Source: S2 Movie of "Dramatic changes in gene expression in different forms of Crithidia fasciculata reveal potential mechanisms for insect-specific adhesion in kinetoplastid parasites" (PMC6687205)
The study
C. fasciculata is a single-celled kinetoplastid parasite of mosquitoes. It has a swimming form with a flagellum (nectomonad) and a rounder, attached form with a very short flagellum (haptomonad). The authors compare the two forms in culture and in the mosquito hindgut, by microscopy and RNA sequencing.

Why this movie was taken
To follow live adherent cells in culture. Swimming cells (strain CfC1) were left to attach to a poly-L-lysine-coated glass-bottom dish for 2 h, then washed three times to remove unattached cells. Medium was added back and a coverslip sealed on top. This is a second field of the experiment in S1 Movie. One panel, differential interference contrast (transmitted light, grey), no fluorescent marker shown. Caption: one image every 2 min 30 s (methods say every 2 min; many frames in the file may be duplicates). The printed clock runs from 00:00:00 to 001:01:00:25, apparently day:h:min:s, about 25 h. Scale bar 10 µm.

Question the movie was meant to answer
How do attached cells behave over about a day, and what becomes of them and of any offspring?

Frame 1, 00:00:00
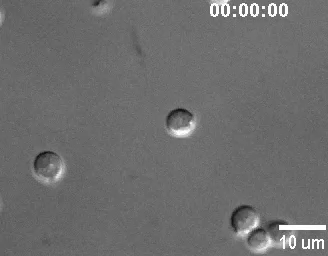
Crithidia fasciculata haptomonads are founders: each settles on a surface, holds on by a much-shortened flagellum and can divide in place. In the mosquito hindgut, that flagellum spreads against the cuticle and is anchored by hemidesmosome-like plaques, so the parasite resists the flow of gut contents. The swimming nectomonad instead pulls itself along with a long beating flagellum. A single mitochondrion with its kinetoplast DNA, the nucleus and the flagellar base must all be duplicated at each division. Here swimmers had 2 h to attach before the loose ones were washed away, so the movie asks whether attached cells stay, how they divide, and whether their offspring remain attached or regrow a flagellum and swim off.

At the start, the population is sparse and already haptomonad-like: two well-separated cells and a small group of three touching cells are nearly spherical, about 5–6 µm across, with no long flagellum visible. The group could be siblings from a recent division or cells that settled together; one frame cannot tell. No cell shows a cleavage furrow. The attachment flagellum itself is not resolved, probably because it is short and lies beneath the body, and the charged poly-L-lysine may also help hold the cells.

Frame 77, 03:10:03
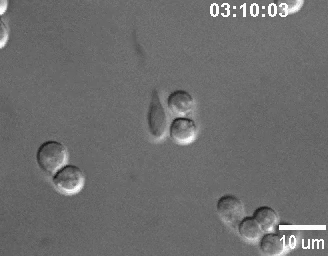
The attached cells are proliferating in place, and one newborn is already leaving, so haptomonads stay in the cell cycle and can give daughters of either fate. Both isolated founders and one cell of the group cleave by about 1 h, with the central founder creased at 30 min. Such close timing suggests similar cell-cycle stages after attachment. In trypanosomes, the furrow runs along the long axis without an actomyosin ring (PMC10863849), between the duplicated flagella. Here the two isolated pairs stay side by side for two more hours, consistent with each daughter inheriting an anchor, although none is resolved.

In the group, the sisters differ. At 1 h 15–20 min the outer daughter becomes a fan of overlapping outlines that converge on its inner end, so it is swinging on a tether, probably driven by a flagellum too faint to resolve. By 1 h 25 min it is gone, about 25 min after cleavage, and its sister stays. Its mother may not have fully withdrawn its flagellum before dividing, which is rare but known in this species (PMC11520290). Another cell of the group divides between about 2 h 55 min and 3 h 10 min.

Free swimmers, scarce for 2 h, now appear: four near the pairs at 3 h, one beside the intact central pair now. Their parentage is unknown.

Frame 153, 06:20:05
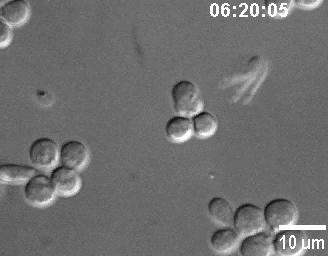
The attached haptomonads are completing a second round of division, and their daughters largely stay, so founders are becoming small clonal rosettes. Both cells of the left pair divide between 4 h 10 min and 4 h 45 min, about 3.5 h after the first cleavage. The four daughters shift from a square to a diamond and back to a looser square without separating, as if each can pivot on its anchor.

The central siblings lag and have lost synchrony: the lower divides between 5 h 20 min and 5 h 50 min, while the upper is now elongated and creased, probably starting cytokinesis. In the group, an enlarged outer cell splits by 5 h 10 min, leaving two small, ovoid daughters. One of them blurs at 5 h 10–20 min and shows doubled outlines at 5 h 40 min, as if rocking, yet it is still attached, so movement alone does not mean departure.

Nectomonad-like swimmers come and go, some blurred by movement; the tapered visitor beside the central pair left by 3 h 15 min, and others took its place. A rounded fifth cell beside the left quartet also proved transient. No attached cell is seen leaving in this interval, so these swimmers could be wash survivors or offspring released earlier or outside the field.

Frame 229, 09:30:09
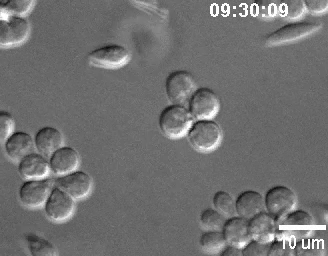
The haptomonads are going through a third round of division, again keeping most daughters, so clones are doubling in place. First, one cell of the left quartet shows how freely an anchored cell can tilt: from 6 h 25 min it rises over its neighbours, becoming compact, bright-rimmed and textured as it is seen nearly end-on, and by 6 h 45 min it lies flat again. Only four cells are present, so crowding is not required.

The left four enlarge until about 7 h 20 min, then cleave one after another: one has divided by 7 h 55 min and eight cells are present by 9 h. That is again roughly 3.5–4 h per cycle, with siblings drifting out of step. Several daughters are teardrop-shaped with narrow ends converging centrally, probably their flagellar ends, which would let dividing cells share a small attachment zone.

The central upper cell finishes cytokinesis by 6 h 50 min, and its clone of four then grows without dividing. In the lower-right group, an outer cell splits by 8 h 50 min into two small daughters.

Swimmers keep passing. A pear-shaped cell arrives below the left rosette at 7 h 50 min and lingers there, shifting and turning. The central four and probably the left eight are all accounted for, so these two clones give no evidence yet of releasing swimmers.

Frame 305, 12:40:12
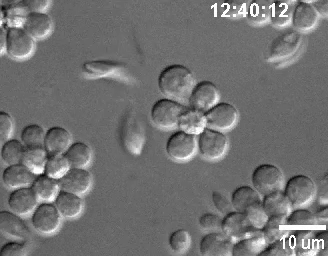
The haptomonads are dividing again and packing daughters around shared centres, while the lower-right group shows both leaving and a reversible bout of movement. There, the two small edge daughters lengthen from about 9 h 35 min, one becoming a spindle, and both are gone by 10 h 05 min, probably as nectomonads. The remaining edge cell then lengthens. From about 10 h 20 min to 11 h 55 min it repeatedly shows doubled or fanned outlines that converge on its inner end, so it swings on its tether, probably by a regrown but unresolved flagellum. It does not leave: it shortens, is round by 12 h 10–15 min and cleaves by 12 h 25 min. One of its two small daughters is already pointed.

In the central clone, two cells cleave between 10 h and 10 h 30 min and a third by about 11 h 30 min, giving seven; the fourth sibling stays enlarged and undivided. This round comes about 4–4.5 h after the last. One new daughter stands textured in the middle, probably upright. The left rosette cleaves asynchronously from about 11 h and reaches about twelve.

The pear-shaped cell probably settles at the left rosette's lower edge from 10 h 45 min; the cell there rounds up and divides by 11 h 40 min. If it is the same one, a free cell has re-entered attached growth.

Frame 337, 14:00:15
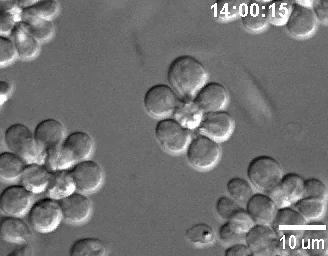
The two large haptomonad clones are mostly growing between divisions, while in the lower-right group both daughters of the cell that had rocked and then divided are lost. They are small and lengthened by 12 h 50 min; only one, pointed outward, remains at 13 h 15–20 min, and it is gone by 13 h 25 min, about an hour after its birth. Both probably regrew a flagellum and left, though neither flagellum nor release is seen. A mother that moved but stayed has thus produced two leaving offspring, as if the swimmer programme began before division and was completed after it. By 13 h 50 min a neighbouring cell's division has put a new pair of small, ovoid cells at that edge, and a large outer cell has split by 14 h.

In the central clone, all seven cells stay and the recent daughters enlarge. The lagging sibling swells further without cleaving, more than 7 h after its birth and well past its siblings' cycles. It still tapers to the shared centre, so it is probably anchored but delayed before or in cytokinesis. The left rosette holds roughly twelve cells with no clear cleavage, while inner cells shift and outer cells pull into longer teardrops.

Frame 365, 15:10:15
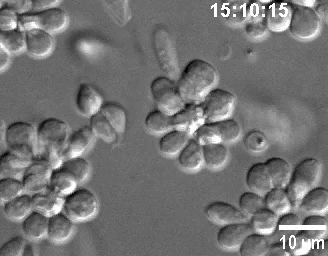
The large haptomonad clones have entered a fourth round of division, about 4 h after the last, and daughters still largely stay at the shared centre. In the central clone, the lower-left, lower-right and bottom cells cleave between 14 h 10 min and 14 h 50 min, and the upper-left cell by 15 h 10 min, giving about eleven. The swollen sibling is broader but uncleaved, now over 8 h after its birth, so growth is probably continuing while cytokinesis is blocked.

The left rosette's upper-right and bottom cells split by 14 h 50 min, followed by others. By 15 h 10 min one upper-right daughter has lengthened outward, its sister is no longer distinct, and a loose trio touches its tip, one bearing a short tail-like projection. The sister could be among them, or all three could be visitors.

In the lower-right group, two small edge cells lengthen by 14 h 20 min and are gone by 14 h 35 min, strengthening the case for offspring leaving; its largest outer cell finally cleaves by 15 h 10 min.

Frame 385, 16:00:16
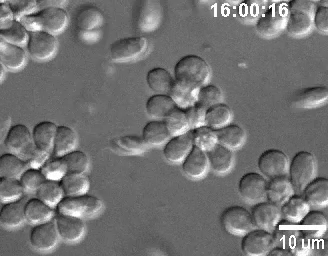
The haptomonads are finishing their fourth round of division, including the long-delayed sibling, while some offspring leave two of the clones. In the central clone, the swollen sibling lengthens inward, shows a crosswise crease by about 15 h 35 min, and by 15 h 55 min is a smaller, rounded outer body over a distinct textured inner one. The outer body is clearly narrower than the swollen cell was, so this is most likely its cytokinesis, about 9 h after its birth, with the inner daughter standing upright as another newborn of this clone did earlier. Its growth was not blocked during the delay; only division was late. The upper-right cell also cleaves between 15 h 50 min and 16 h, bringing the clone to about fourteen.

In the left rosette, the large lower-right cell splits from about 15 h 30 min and a top cell by 15 h 50 min. The rosette's lengthened upper-right daughter, pointed at 15 h 15 min, and the loose trio are gone by 15 h 20 min, so that clone too has probably released offspring. In the lower-right group, an elongated edge cell blurs at 15 h 15 min, as if moving, and is gone by 15 h 20 min.

These repeated losses support stay-or-leave fates after division. The tapered and pear-shaped cells nearby remain of unknown parentage.

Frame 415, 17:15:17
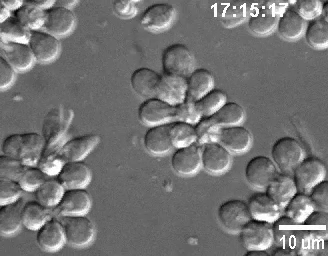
The haptomonad clones are making offspring that change shape and move, in the left rosette and at the lower-right group's edge. In the left rosette, the lower-right elongated cell, probably a daughter of the recent division there, bends and shows a doubled tip at 16 h 10 min, and is gone by 16 h 15 min while its neighbour stays. At the clone's top, cells lengthen from about 16 h 40 min, and by 17 h 15 min one is a pointed spindle beside another with streaked, multiple outlines. Their inner ends still reach the shared centre, which fits daughters changing to nectomonad shape while held at the flagellar end, although no growing flagellum is resolved. The broad, creased neighbour may be starting cytokinesis.

An outer cell of the lower-right group swings on its inner end instead: its direction and doubled outlines change between images for about an hour from 16 h, and by 17 h 15 min it has rounded up, still attached. This repeats the earlier rocking cell that stayed.

The central clone keeps its roughly fourteen cells, which enlarge into teardrops without clear cleavage. The two bodies left by the swollen sibling remain separately outlined, as expected of daughters, the inner one still upright. A faint filament beside the lower-right group resembles a flagellum, owner unclear.

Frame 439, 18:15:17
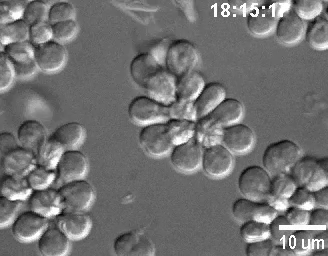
The haptomonads show that moving or lengthening does not itself commit a cell to leave, yet offspring of a moving mother can go. In the left rosette, the spindle is longest at 17 h 25 min and gone by 17 h 30 min, probably swimming off as a nectomonad. The streaked cell stays anchored, keeps doubled outlines to 17 h 55 min as if rocking, then settles into a smooth teardrop, perhaps because its flagellum stopped beating or never grew out. Their creased neighbour has divided by 17 h 35 min.

In the lower-right group, the outer cell that had been swinging cleaves by 17 h 30 min. One small daughter is gone by 17 h 55 min; the other has become long and pointed, and by 18 h 05 min its place is empty while an elongated cell lies just off that edge, pointing away. That cell is probably the daughter, about 35 min old, although a visitor cannot be excluded.

The upper-left clone's outer cells split by 18 h 05 min. The central clone keeps growing without clear cleavage, and the textured inner body shifts sideways from the outer one, confirming that they are separate cells. A two-lobed cell below this clone carries a thin filament, perhaps a flagellate dividing.

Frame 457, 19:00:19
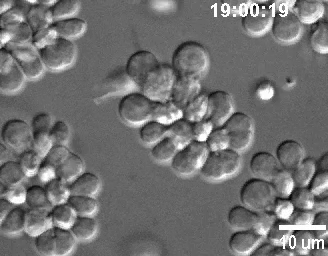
The large haptomonad clones are entering a fifth round of division, roughly 4 h after the last, still mostly keeping daughters. In the left rosette, an outer right cell and an inner neighbour split by 18 h 40 min; the top teardrop, probably the lengthened cell that stayed, cleaves into two by 18 h 50 min, so its brief remodelling did not end proliferation. Two more cells are creased by 19 h.

In the central clone, the lower-left cell splits between 18 h 40 min and 18 h 50 min, and the right and two bottom cells become two-lobed. An upper-right cell slides inward and turns textured, as a cell does when it tilts upright. The two daughters of the long-delayed sibling, one round and outermost, the other textured and still upright, enlarge without dividing, about 3 h after their birth, so both are now growing on an ordinary schedule.

The lower-right group's large outer cell also divides, keeping both daughters. The two-lobed flagellate below the central clone becomes a rounded pair, then is gone by 18 h 50 min, so a free cell seems to have been dividing beside the attached ones. No clone visibly releases offspring; the tapered cell now beside the central clone may be a visitor.

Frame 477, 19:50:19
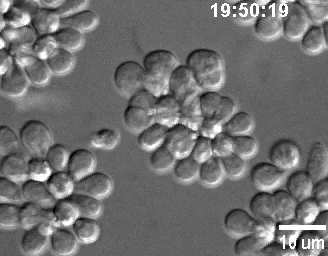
The haptomonad clones are finishing their fifth round of division, and some newborn cells probably leave within minutes. In the central clone, the right and lower two-lobed cells separate by 19 h 20 min. An inner right cell and the left-edge cell follow by 19 h 50 min, the latter briefly becoming angular first. The large upper-right cell, the outer daughter of the long-delayed sibling, becomes pointed, then rounds and shows a crosswise crease; its textured sister broadens and becomes two-part at the same time. Both are thus starting cytokinesis about 4 h after their birth, so the earlier 9 h delay was not inherited and the sisters kept step.

In the left rosette, the two small top daughters lengthen and blur at 19 h 05 min and are gone by 19 h 10 min, about 20 min after their birth, while neighbouring pairs stay. The lengthened cell that stayed has thus probably produced two leaving offspring, the same sequence seen twice at the lower-right group's edge. A tapered swimmer touches that spot at 19 h 15 min and may be one of them. In the lower-right group, a long cell points outward from 19 h 20 min, a slender inner one disappears by 19 h 25 min, and the large outer cell furrows from its free edge.

Other swimmers nearby remain of unknown parentage.

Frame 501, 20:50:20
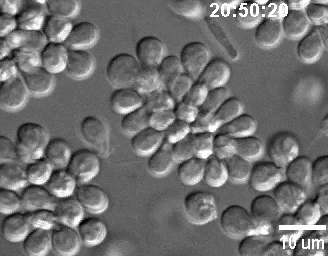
The haptomonad clones keep most of their newest daughters while still losing a few. In the central clone, the large upper-right cell completes cytokinesis: its crosswise crease deepens, two lobes part by about 20 h 10 min, and by 20 h 50 min both daughters are full teardrops tapering toward the shared centre. Its textured sister divides over the same minutes, one daughter lying outward as a smooth teardrop and the other staying upright below. The lineage of the once-swollen sibling has therefore returned to a cycle of roughly 4 h, so its first division was delayed rather than its descendants impaired. The left-edge daughters also stay.

In the left rosette, two neighbouring outer right cells narrow by 20 h 20 min, the lower showing multiple outlines as if moving. Only one, longer, remains at 20 h 25 min; it still shows doubled outlines at 20 h 40 min, then settles into a smooth teardrop. This repeats the earlier split fate, although the missing cell could be hidden. The lower-right group's outward-pointing cell is gone by about 20 h 15 min, probably another departure.

Unattached cells appear in every view. The pear-shaped one beside the left rosette has moving outlines and a faint filament nearby, probably its flagellum; its parentage is unknown.

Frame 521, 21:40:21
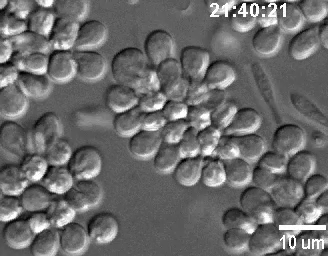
The haptomonad clones are out of step: the lower-right group and left rosette divide while the central clone mostly grows. In the lower-right group, the outermost teardrop keeps its shape until about 21 h 20 min, cleaves by 21 h 30 min, and by 21 h 40 min has left two small daughters with inner ends together. Its neighbour beside the central clone rounds and enlarges, creases at 21 h 30 min and is then two cells. Slow growth followed by cleavage within about 10–20 min is consistent with a short cytokinesis, and both pairs are still in place.

In the left rosette, the broad top cell has probably split by 21 h 30 min; the lengthened right-hand cell and streaked material between the lobes suggest movement, though departure is not seen. An outer right cell is now two-lobed.

The central clone's right-hand cells narrow and shift inward, probably tilting under crowding, and an upper-right cell turns angular, perhaps before dividing. The pear-shaped cell and an isolated round one left by 21 h. Tapered swimmers arrive later, parentage unknown.

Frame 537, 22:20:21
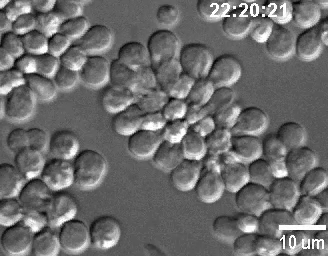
The haptomonads are again producing both fates, with divisions that keep both daughters and remodelled cells that disappear. In the left rosette, the lengthened top cell bends, becomes a pointed spindle still joined at its inner end by 22 h, and is gone by 22 h 10 min. This is probably another departure as a nectomonad, completing the movement suspected earlier. Its broad neighbour stays and becomes two-lobed over the same 10 min. The outer right two-lobed cell resolves into two small cells by 21 h 50 min; the outer one is blurred at 22 h 10 min, as if moving, and gone by 22 h 20 min. A free spindle passes at 22 h 10 min, but cannot be matched to either loss.

Elsewhere daughters stay. The upper-left clone's large edge cell cleaves by 22 h 10 min, one daughter ending nearer its outer neighbour. The central clone's big upper-left cell creases and then separates by 22 h 20 min, and the lower-right group's top cell splits around 22 h. Growth thus remains slow and cleavage quick, with clones and siblings still unsynchronised.

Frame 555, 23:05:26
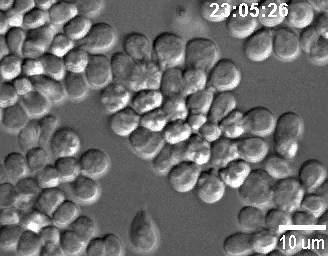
The haptomonads are again dividing into daughters that stay or go, and the lower-right group loses offspring at two edges. Its large outer right-hand cell becomes two-lobed by 22 h 35 min and forms smaller daughters by 22 h 40 min. A pointed, spindle-like cell occupies their place at 22 h 50 min and is gone by 22 h 55 min, so one or both newborns probably took nectomonad shape and left within about 20 min of birth. At the opposite, outer edge, the pair born about 21 h 30 min changes too: one cell stretches steadily from 22 h 35 min into an outward-pointing rod with doubled outlines at 22 h 45 min, and it is gone by 22 h 55 min, leaving rounder neighbours. Release and flagella are unseen in both cases.

In the left rosette, the big right-hand cell furrows from its free edge by 22 h 35 min, and its daughters separate, round up and remain. The paired top cells do the opposite, becoming narrow and streaked by 23 h 05 min, perhaps preparing to leave. The lower-right edge cell of this rosette and a large upper-left clone cell also divide.

The central clone stays crowded; a broad lower-left cell is now creased, probably starting cytokinesis. Nearby swimmers remain of unknown parentage.

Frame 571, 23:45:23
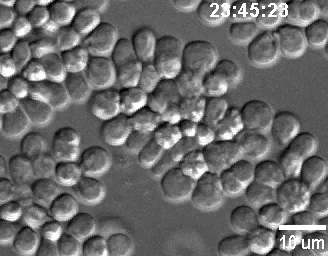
The haptomonads are in a busy stretch of division, mostly keeping daughters, though the left rosette has probably lost more. Its streaked top pair still looks narrow and doubled at 23 h 10 min and is gone by 23 h 20 min, as expected if they were becoming nectomonads, though their exit is unseen. A textured cell in that rosette becomes two-lobed from about 23 h 30 min.

In the central clone, the creased lower-left cell completes cytokinesis by 23 h 20 min. One daughter lengthens into a smooth rod while its sister sinks partly behind neighbours; a slender cell beside them also stretches. Both rods still point inward, so they may be remodelling or simply squeezed. The upper-right cell cleaves by 23 h 40 min, and a textured inner body resolves into two cells, probably an upright cell dividing. Where this clone meets the lower-right group, two more broad cells split by 23 h 45 min.

The pear-shaped cell swims off by 23 h 20 min; other free cells pass, parentage unknown.

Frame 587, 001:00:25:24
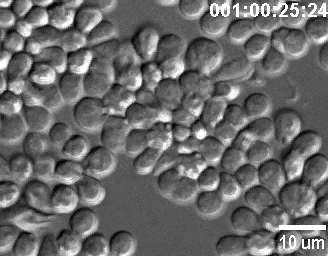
The haptomonads continue their burst of division, and one newborn is remodelling while its sister stays round. The central clone's upper-right cell, divided by 23 h 40 min, leaves an outer daughter that lengthens steadily from midnight. It blurs at 24 h 20 min and is an outward-pointing spindle with multiple outlines by 24 h 25 min, about 45 min after birth. It is probably moving while still held at its inner end; thin filaments nearby could be flagella, but their owners are unclear.

Most other daughters stay. Where this clone meets the lower-right group, broad and textured cells cleave between 23 h 50 min and 24 h 10 min; a bottom cell follows by 24 h 10 min and its neighbour is now creased. The left rosette's two-lobed textured cell separates into two by 24 h 10 min, while a lower cell there becomes streaked and pointed, perhaps also remodelling. A free spindle beside it at 24 h 20 min is gone 5 min later, parentage unknown. The upper-right clone's large edge cell also divides and keeps its daughters.

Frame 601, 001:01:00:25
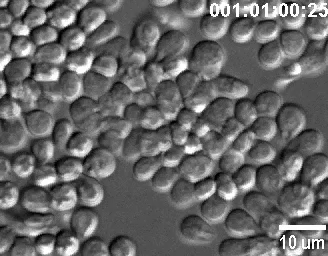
The haptomonads end the day still producing both fates. The central clone's lengthened newborn is a full-length spindle at 24 h 30 min, shows doubled outlines at 24 h 35 min while still touching the clone, and is gone by 24 h 40 min, about an hour after birth. It probably swam off as a nectomonad, though its release is unseen. The small, streak-tipped cell beneath it is its sister; she lengthens over the same minutes but stays as an outward-facing teardrop, so the two daughters of one division take different fates. The left rosette's pointed cell likewise becomes a smooth, narrow oval and stays.

The upper-right clone probably loses an offspring too. One daughter of its large edge cell, born about 24 h 05 min, becomes pointed by 24 h 35 min, then a curved spindle with a bright, thin tip at 24 h 50–55 min, and is gone at 25 h while neighbours remain. The tip may be a flagellum, but swimmers pass close by, so a visitor could be involved.

Division continues: a broad cell at the central clone's left edge has probably split, and the large round cell beside it becomes clearly two-lobed by 25 h.

Over 25 h, a few founders have become a crowded attached population that probably sheds swimmers throughout, consistent with haptomonads both colonising a surface and seeding dispersal.

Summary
Attached *Crithidia* haptomonads grow slowly, divide quickly in place and mostly keep their daughters. At 00:00 the founders are a few nearly spherical cells with no long flagellum visible. The two isolated founders cleave by about 1 h. Further rounds follow roughly every 3.5–4.5 h, with siblings losing synchrony by about 5 h. Growth takes hours, while visible cleavage often takes only 10–30 min. Daughters taper inward and become rosettes around shared centres, probably where short attachment flagella are anchored; none is resolved. Single cells can tilt upright and lie down again, already in a clone of four. Attached cells cover about 6% of the field at the start and about 80% at 25 h, including clones growing in from its edges.

A minority of offspring leave, from the start. A newborn swung on its tether at 1 h 15–20 min and was gone by 1 h 25 min. Other strong cases are at 9 h 35 min–10 h 05 min, 12 h 50 min–13 h 25 min, 17 h 30 min–18 h 05 min, 22 h–22 h 10 min and 23 h 40 min–24 h 40 min.

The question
The movie answers the question partly. Attached cells clearly persist and proliferate for a day, and most offspring stay attached. It strongly suggests that others become swimmers: cells lengthen, move while held at the inner end, then vanish between images. Free cells were scarce for 2 h (about 0.5 per image in a rough automatic count) and then two to five per image up to 12 h, which fits offspring, here or nearby, better than wash survivors. The instant of release and a growing flagellum were never caught, and usable images are 5 min apart. Overlap after about 20 h makes some losses ambiguous. Return to the surface is less certain: a pear-shaped visitor probably settled by the left rosette and divided by 11 h 40 min. The charged coating may favour staying.

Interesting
First, movement does not commit a cell to leave, but it may predict its daughters' fate. Cells that moved from about 10 h 20 min, 16 h and 17 h 15 min stayed and divided, and in each case both daughters were soon gone. Other work reports divisions giving two attached or two swimming cells (PMC11520290); here some sisters also split, as at 1 h 25 min and 24 h 40 min. Commitment may begin before division. Moderately sure; test with a flagellar membrane marker and faster imaging.

Second, rosettes may share a small attachment zone, with each new anchor built beside the old one. Daughters pivot and tilt even when uncrowded. Moderately sure; test with electron microscopy of rosette bases or a labelled attachment-plaque protein, on coated and uncoated surfaces.

Third, one central-clone sibling swelled and divided only about 9 h after birth, near 15 h 45 min. Both of its daughters then divided about 4 h later, by 20 h 10 min. Division was delayed while growth continued, and the delay was not passed on; the cause, perhaps slow kinetoplast or nuclear segregation, is a guess. Moderately sure of the timing; test by tracking sparse cells with labelled nuclei, kinetoplasts and basal bodies.

